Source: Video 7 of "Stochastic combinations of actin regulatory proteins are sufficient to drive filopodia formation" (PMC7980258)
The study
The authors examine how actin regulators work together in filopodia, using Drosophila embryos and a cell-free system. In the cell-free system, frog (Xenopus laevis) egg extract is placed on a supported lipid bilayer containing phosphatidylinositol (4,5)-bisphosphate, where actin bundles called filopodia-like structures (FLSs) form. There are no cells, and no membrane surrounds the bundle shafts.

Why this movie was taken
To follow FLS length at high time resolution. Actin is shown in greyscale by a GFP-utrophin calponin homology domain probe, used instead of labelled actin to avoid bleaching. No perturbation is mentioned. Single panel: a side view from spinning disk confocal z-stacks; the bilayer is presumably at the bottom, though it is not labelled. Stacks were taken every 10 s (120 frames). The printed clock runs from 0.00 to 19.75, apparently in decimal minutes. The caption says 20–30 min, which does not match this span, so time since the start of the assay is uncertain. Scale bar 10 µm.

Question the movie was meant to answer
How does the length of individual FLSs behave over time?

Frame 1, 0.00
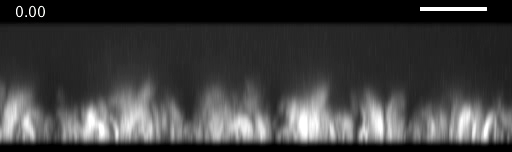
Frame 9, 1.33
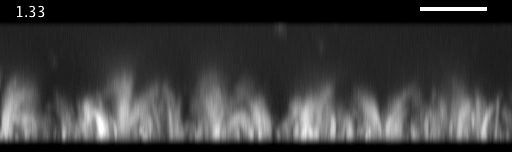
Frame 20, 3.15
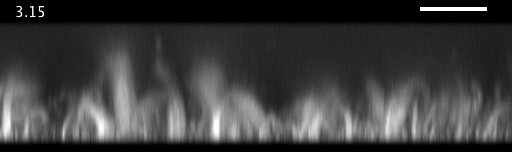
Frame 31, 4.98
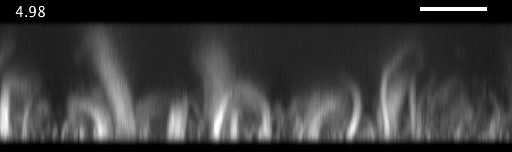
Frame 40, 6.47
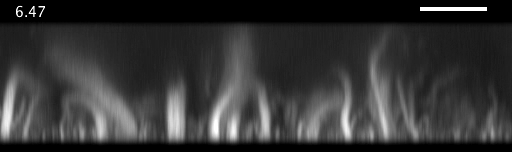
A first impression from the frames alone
A bundle site switches to denser actin output, and the dense stretch moves outward as a datable front. Seen: at about 1.3-1.7 min a broad, dim plume gains a narrow, very bright root. The top of the bright part then climbs smoothly, at very roughly 1 µm/min in projected height, from near the membrane to about 6-7 µm by frame 31. It later separates as the bright shaft, while the older plume stays dim and fades. The notes treated the spot as denser or converged shafts and the later shaft as a separate FLS. Together they suggest one event: a membrane complex steps up filament number, or a second-generation bundle starts inside an old root, and the new dense actin is carried outward. Established: insertion at the membrane moves older actin away. Inference: bundle density is a record of past complex activity, so thickness can be reset abruptly while length history continues. Lateral zipping of shafts from the base upward is the main alternative.

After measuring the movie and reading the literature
New bright bundle grows beside a dim one
In one event, a narrow bright actin bundle grew up from the membrane at about 1.1 micrometres a minute within the outline of a wider, dimmer bundle, and the two later lay side by side, so it is more likely a second bundle overlapping the first in side view than one bundle changing its density.

The tests that would settle this cannot be run here: the movie has one channel, one side view, no depth axis and no bleach mark. Whether there are one or two feet on the bilayer is therefore inferred.

In this cell-free assay actin is added at the membrane, so a bundle's oldest actin lies farthest out. The first reader saw a bright stretch climb a dim plume and proposed that one membrane complex had stepped up its output.

The event is real. A narrow root at x 216-217, already present in frame 1, brightens over frames 9-15 while the whole-field mean is flat, although a neighbouring site also rises. The bright core climbs from 2.9 to 6.0 µm by frames 29-31, at 1.11 µm/min, reaching successive heights in order. Plain thresholds do not recover this slope, and clipping hides the size of the step.

The single-bundle reading is weaker than the overlap reading. At 4.7 µm the broad plume keeps at least 80% of its level in 17 of 17 frames after the core arrives; at 3.6 µm it does so in 14 of 17, with a fall of about 20% from its peak. Later a dim peak lies beside the bright shaft in 24 of 24 frames (49-72) at 8.6 µm, in 14 of 24 at 5.0 and in only 7 of 24 at 3.8. The sideways motions of plume and shaft are unrelated (r 0.03). Against this, a second peak is found in only 2 of frames 31-48 (18 frames) at 8.6 µm: for that time the shaft runs into the plume without a break. I favour two neighbouring FLSs, the younger dense and growing, at about 70%.

Zipping is not excluded. During the step the root gains signal without loss from either flank, but the left flank drops later. The late stump, the proposed second example, shows no comparable brightness step at its foot; its dim limb is lifted as it grows at about 1.85 µm/min, as expected for insertion at the membrane.

The paper reports FLSs appearing throughout the experiment (Fig. S2A), actin rising as each forms (Fig. 3A) and shafts dimming with distance (Fig. S4). It does not discuss a density front. The nearest opened paper, PMC11668490, separates bright fresh actin at the membrane end from faint old actin by bleaching. The climb rate is within the growth range of Fig. 5A. All of this rests on one event; what made the root brighten is untested.

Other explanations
(a) One complex switches to denser output and the dense actin is carried outward (first reader). For: ordered half-rise with height and similar front and plume speeds; unbroken shaft-to-plume line in most of frames 31-48 and the 20% fall in broad level at 3.6 µm. Against: broad level kept at 4.7 µm in 17 of 17 frames; side-by-side peaks in 24 of 24 late frames at 8.6 µm. A mother bundle that splits lengthwise could give both, and is counted here. About 12%.
(b) Shafts zip or converge from the base upward. For: left flank at 3.6 µm goes 103, 81, 93, 61; broad level at 3.6 µm falls about 20%; near-base signal over x 188-241 falls 106 to 93 in frames 13-31. Against: during the step (frames 7-13) the root gains 120 to 137 with flanks 72 to 74 and 106 to 107; right flank steady. Clipping and unknown projection type weaken any conservation test. About 13%.
(c) Gain, focus or drift. Whole-field mean flat in frames 8-15 and root fixed at x 216-217, though the x 177 site also rose. A front ordered in height is not expected. About 2%.
(d) Ordinary dimming with distance along one FLS. Fig. S4 shows actin intensity and area falling along the shaft; explains a dim distal plume, not the timed climb. About 3%.

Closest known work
Nearest: PMC11668490 (opened, passages read). Same FLS assay; after whole-field bleaching, bright fresh actin is added at the FLS tip (membrane end) while faint old actin is followed and disassembles. Same: bright proximal stretch against dim older actin. Differs: contrast made by bleaching, not natural.
PMC7980258 (source; passages and FLS figures): same assay and movie; FLS appearance, actin rise and length change plotted; density along a shaft is not followed in time.
PMC7147113 (opened, passages read): FLS assay and SNX9; no density front in the passages read.
PMC2538570 (not opened; abstract opening seen): Arp2/3 and fascin bundles in vitro.
Lee et al. 2010, the first FLS paper, was not found.
Left as new: on the preferred reading, nothing but one described example; on the density-switch reading, a natural density mark, which is not established here.

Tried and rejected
Grey-level thresholds for the front: inconsistent slopes, -0.08 to 0.42 µm/min, because of the plume's own light. Contrast threshold 20: follows plume texture before frame 18. Integrated-intensity conservation: weak because of clipping. Fits at 5.6-6.6 µm: poorly constrained. Second-peak search to the right of the tracked shaft: below 5 µm it mostly picks up the x 234 root, so its high counts there (18 of 18 at 3.8 µm in frames 31-48) are not evidence for the plume; the narrower gap window was used. Stump as a second density switch: not supported; base brightness stays at 231-250 in frames 61-109 with no step of comparable size, though clipping could hide one; the dim limb stays joined near the top of the growing stump, frames 99-110. Tracker failed at x 118 and gave no clear slope at x 174.

